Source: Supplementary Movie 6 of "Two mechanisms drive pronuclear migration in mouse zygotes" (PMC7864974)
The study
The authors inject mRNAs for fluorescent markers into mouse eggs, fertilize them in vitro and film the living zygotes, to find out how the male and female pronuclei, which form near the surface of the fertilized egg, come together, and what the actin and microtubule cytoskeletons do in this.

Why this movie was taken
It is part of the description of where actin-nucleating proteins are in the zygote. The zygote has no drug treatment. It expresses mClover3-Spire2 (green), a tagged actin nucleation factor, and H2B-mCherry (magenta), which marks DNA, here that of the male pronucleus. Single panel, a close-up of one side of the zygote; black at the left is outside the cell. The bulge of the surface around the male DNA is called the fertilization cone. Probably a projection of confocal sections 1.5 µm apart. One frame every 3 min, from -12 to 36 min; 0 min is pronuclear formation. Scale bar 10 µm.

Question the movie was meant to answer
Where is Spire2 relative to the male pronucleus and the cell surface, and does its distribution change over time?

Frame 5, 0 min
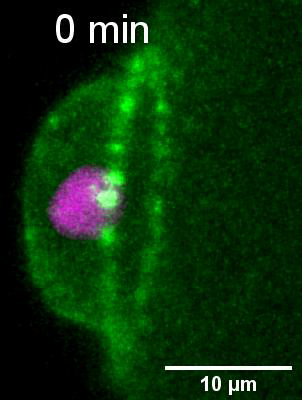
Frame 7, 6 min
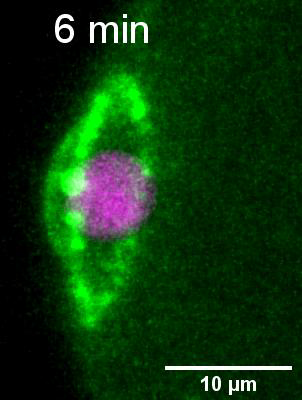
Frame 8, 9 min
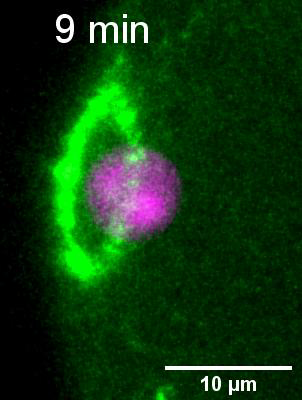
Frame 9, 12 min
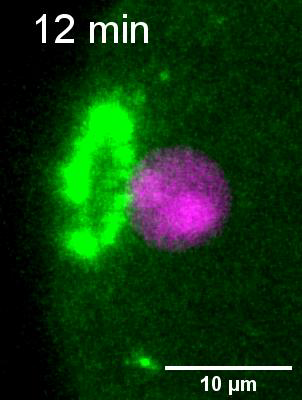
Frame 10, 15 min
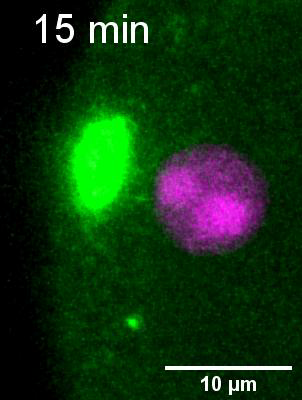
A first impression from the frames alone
Spire2 forms a closing ring that ends as one dense cortical patch. Seen: from -3 min the band at the cone base resolves into two strands that meet at the shoulders. By 6-9 min they form a nearly closed loop. Its long axis falls from about 20 µm (6 min) to 16, 13 and 8 µm (15 min), both axes shrink between 9 and 12 min, and the opening is gone at 15 min. The background asks only where Spire2 is; a hoop that closes behind the pronucleus is more specific than a cortical accumulation. Inference: the cone neck may close like a cytokinetic or wound-closing purse-string, with Spire2 nucleating actin in the hoop. Tilt, loss of part of the ring from the imaged volume and overexpressed Spire2 remain caveats.

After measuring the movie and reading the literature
Spire2 ring around the sperm bulge closes up
In one filmed fertilized mouse egg, a tagged actin-building protein, Spire2, forms a ring around the base of the bulge that holds the sperm DNA, and the ring shrinks to one spot within about 15-20 minutes; the source paper already says and draws this.

What closes the ring was not tested: these files hold no myosin marker, no ring cutting, no 3D stack and no endogenous Spire2. What can be checked is whether the ring is there, and it is.

When a mouse sperm enters, the egg surface above the paternal DNA bulges into a fertilization cone. The cone then flattens and the new male pronucleus moves inwards. In this zygote (1 of 1 filmed often enough to see a loop) two strands of tagged Spire2, 4 µm apart, appear at -3 min, join at both shoulders and enclose about 17 µm² at 6-9 min. Vertical extent then falls from 20.1 to 18.2, 13.7, 8.8 and 6.5 µm between 6 and 18 min, ending as a patch about 5 µm wide. A tilted ring of fixed size could not do this. Total signal rises about 1.8-fold from 0 to 9 min, so Spire2 is probably added as the ring shrinks.

Some measurements go the other way. The loop is closed only at one threshold per frame; fixed-threshold extent grows before 6 min as the ring brightens; a neighbouring spot inflates late sizes; the short axis hardly changes between 9 and 12 min (8.2 to 8.1 µm); and up to 32% of the patch is clipped, so the moment the hole closes is uncertain.

In a second zygote with much more Spire2 (Movie 10), clusters along the cone base converge from about 54 to 15 µm and fuse by 66 min, without a resolved loop. So convergence is seen in 2 of 2 zygotes.

It is not new. The paper says the Spire2 ring at the cone base 'contracted and eventually coalesced into a single spot directly behind the male pronucleus'. Fig. 4b shows this very zygote with a sketch, and Fig. 10 draws the ring.

The purse-string is not the authors' argument. Blocking Rab11a removes most Spire2 enrichment (21 zygotes per group, Fig. 4e), yet flattening is reported as only mildly delayed (the supplementary figure was unavailable). I infer that Spire2 is probably not the main engine of closure. A myosin ring could still pull: the cone has been called an abortive polar body with a similar actomyosin cortex (PMC2746308), and Spire is needed for the polar body furrow (PMC3128265). The laser cuts in Fig. 5 test the push on the pronucleus.

Verdict: real, already reported and drawn; mechanism open.

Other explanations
(1) Purse-string: an actomyosin hoop at the neck actively closes it and Spire2 nucleates its actin, about 25-30%, 0 tests in these movies. For: ring geometry and shrinkage; sperm chromatin induces a cone with an actomyosin structure like the actin cap and myosin II ring of the second polar body; Spire1/2 are enriched in the polar body cleavage furrow and needed for its assembly. Against: flattening only mildly delayed when Spire2 enrichment is mostly lost; the cone flattens instead of pinching off. The laser cuts in the paper test pushing on the pronucleus, not ring tension. (2) Tilt of a constant ring, about 2%: cannot take the long axis from 20 to 6.5 µm and end as a spot. (3) Part of the ring leaving the 20-section stack, about 2%: both ends converge in-plane while signal rises to 9 min; the fall in signal after 12 min is also compatible with dispersal or bleaching and was not resolved. (4) Two separate sheets, about 1%: the strands join at both shoulders. (5) Overexpression exaggerates the density and persistence of the patch: possible, not excluded. mClover3-Spire2 mRNA at 5 µg/ml is called mild overexpression by the authors; high Spire2 makes ectopic patches. Formin-2-eGFP is also enriched at the contracting cone base, but in zygotes co-expressing Spire2.

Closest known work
PMC7864974 (opened; the source, nearest): same zygote, same ring, same closure to a spot, in words and drawings. Left as new: only the size and intensity numbers for this one zygote, and the purse-string idea, which is untested. PMC2746308 (opened in passages): sperm chromatin induces a polar-body-like cortical actomyosin structure and the cone is called an abortive polar body extrusion; disrupting actomyosin abolishes the cone; no Spire2, and about formation, not flattening. PMC3128265 (opened in passages): Spire1/2 and Formin-2 in the meiotic cleavage furrow and needed for it; no fertilization cone. PMC8404465 (opened in passages): F-actin-rich cone around paternal chromosomes; its ring-like domain is a different structure, on the egg surface before fusion. PMC4725770 (opened in passages): later centring by F-actin and myosin-Vb; no cone result in the passages returned.

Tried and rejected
Fixed-threshold size alone: misleading, since it grows from -3 to 6 min as the ring brightens and later includes a separate small spot; several thresholds and the images were used instead. Total intensity as a conservation test: only a lower limit, because of clipping. Movies 5, 7 and 8 as ring repeats: too few sections. Movie 12: patches away from the pronuclei. My first Movie 10 distances (49, 37, 17, 8 µm) left out outlying clusters and are corrected here. Literature searches found no paper on a contractile ring closing the fertilization cone beyond the source; PMC2746308 and PMC8404465 were the relevant neighbours.

